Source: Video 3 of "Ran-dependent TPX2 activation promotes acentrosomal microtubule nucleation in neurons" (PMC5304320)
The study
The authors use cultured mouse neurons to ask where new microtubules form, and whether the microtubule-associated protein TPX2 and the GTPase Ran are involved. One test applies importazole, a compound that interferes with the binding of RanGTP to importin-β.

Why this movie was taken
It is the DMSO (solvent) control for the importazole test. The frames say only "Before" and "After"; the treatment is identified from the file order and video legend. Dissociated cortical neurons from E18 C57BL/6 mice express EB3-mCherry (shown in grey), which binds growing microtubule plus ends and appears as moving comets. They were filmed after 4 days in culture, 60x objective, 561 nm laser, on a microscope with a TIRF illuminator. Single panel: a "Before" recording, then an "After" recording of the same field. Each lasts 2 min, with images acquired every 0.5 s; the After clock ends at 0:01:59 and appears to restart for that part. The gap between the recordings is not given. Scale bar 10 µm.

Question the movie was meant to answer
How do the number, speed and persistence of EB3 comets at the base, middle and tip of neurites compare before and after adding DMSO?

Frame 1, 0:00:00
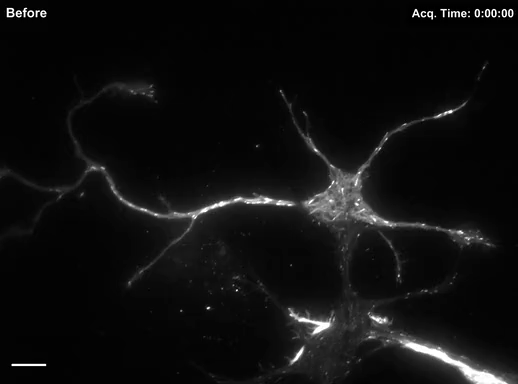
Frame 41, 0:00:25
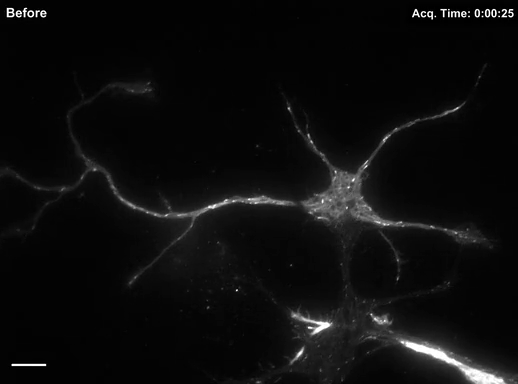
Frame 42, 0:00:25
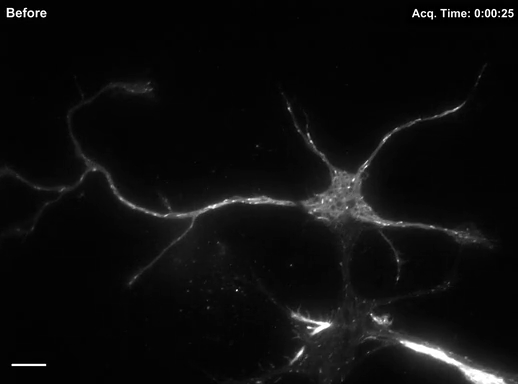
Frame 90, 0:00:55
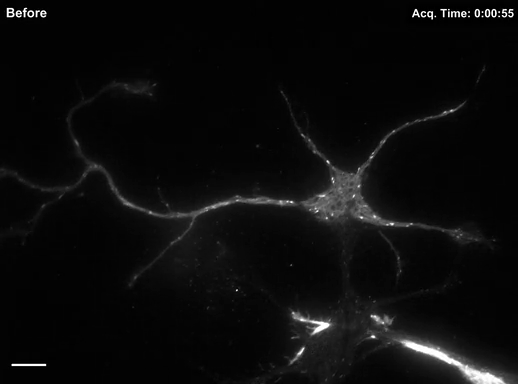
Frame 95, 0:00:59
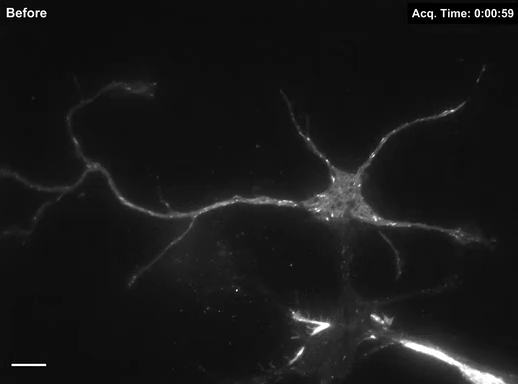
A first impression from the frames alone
Plus-end growth slows by about 40% before any DMSO is added. The notes' tracking gives outward speeds falling from about 0.15 to about 0.09 µm/s within the two-minute Before recording, in long and short neurites alike. DMSO cannot be the cause. Bleaching hides comet tails but should not by itself slow a trackable comet, although loss of dim fast comets could bias the sample. Illumination stress, cooling or handling are inferred causes. A shift this large in the baseline could mask or imitate a drug effect.

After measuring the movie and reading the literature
Microtubule growth slowed in two of four recordings
In the two minutes before any solvent was added, growing microtubule ends in this neuron slowed by roughly a third, and a second neuron filmed before its drug did the same while two other filmed neurons did not clearly do so; light stress from the imaging is the likeliest cause but was not tested.

What is not tested comes first: the cause. No movie varies light or temperature, so the data show slowing, not why.

EB3 comets mark growing microtubule ends, whose speed should be steady in an undisturbed neuron. In the Before half of this DMSO control it is not. Outward tracks fall from a median of 0.121 µm/s to 0.070 µm/s; short segments give a late/early ratio of 0.70 (0.60-0.79). Comparing only the first seconds of comets that appear during filming gives 0.61 (0.48-0.76), so ageing of comets is not the explanation. All 8 neurite paths slow, two of them on few comets.

Field drift and clock drift are absent. Dimming the early comets, reversing the movie and subsampling it do not remove or create the trend. Deceleration within single comets is weaker evidence: 35 of 50 in the first minute but 32 of 56 in the second, and it also appears in the After recording, where age-matched speed is flat.

The slowing is clear in 2 of 4 neurons. Video 4, before importazole, repeats it (0.62 by both measures, 7 of 7 testable neurites). Video 2 gives conflicting results and fails the age-matched test (1.07, few comets). Video 1 shows no significant slowing, though a moderate fall is not excluded. It is therefore not a general feature of this imaging.

Light stress is the best guess. Wäldchen et al. found 558 nm light cut EB1 speed to 70-76% in HeLa cells. Against it, two movies do not clearly slow and local fading does not track local slowing. Cooling or handling fits almost as well. Over the gap in Video 3, speed does not measurably recover (1.01, 0.89-1.28 of the end of Before), which fits either.

The paper does not report this. Fig. 7B averages each recording and marks no DMSO change in 18 neurons; in this one cell the median drops from 0.095 to 0.077 µm/s. In the Video 4 cell, speed is already down from about 0.12 to 0.075 before importazole. There is then a further step at the drug, to 0.78 (0.64-0.87) of the end of Before, which Video 3 lacks, so a drug effect on speed remains plausible. The pooled result and the claim about comet frequency are not challenged. What remains is a caution: in some neurons the baseline itself drifts, and a before/after average hides it.

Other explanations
1. Cooling or handling, e.g. heat loss to the oil objective (about 30%). For: all neurites together, no recovery, not in every movie; both clear cases belong to the add-a-drug experiment, where the chamber may have been handled (inference). Against: a live-cell chamber and Perfect Focus were used. Comet tail length (0.39-0.44 µm) is near the resolution limit and does not decide. No temperature record.
2. Spontaneous change of these cells (about 13%). Only 2 of 4 cells show it, so cell variation is not excluded.
3. Comet ageing or loss of dim fast comets (about 5% as the whole cause). Ageing may explain some same-comet deceleration, but the age-matched test keeps the fall; contrast-matched and dimming tests argue against selection.
4. Clock or stage drift (under 2%): uniform.
5. DMSO: excluded for Before by order of events.

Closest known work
PMC4611486 (Wäldchen 2015, passages opened) is nearest. Same: EB-tracked growth slows after light; 558 nm gives a 70-76% plateau, 640 nm a 40-50% loss. Differs: HeLa, EB1-YFP, graded doses for 225 s, compared before and after. Left as new: only the setting, a drift inside the untreated baseline of neuronal EB3 movies; light as its cause is not shown here.
PMC8606533 (passages opened): discards strongly bleaching EB-3 cells; the passages returned show no slowing.
PMC12539546 (abstract; passage search in a check returned no match) and PMC8718804 (abstract only): leads only.
Nine searches found no report of slowing inside a neuronal EB3 baseline; this is not proof of absence.

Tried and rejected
Comet tail length to separate cooling from light: too near the resolution limit. Bleaching compared between movies: display contrast is rescaled in steps. Local dose-response: no relation visible, few comets. Same-comet deceleration as proof: weakened by its presence in Video 3 After. Video 2 as a repeat: withdrawn after the age-matched test. Temperature literature: one search returned nothing relevant.

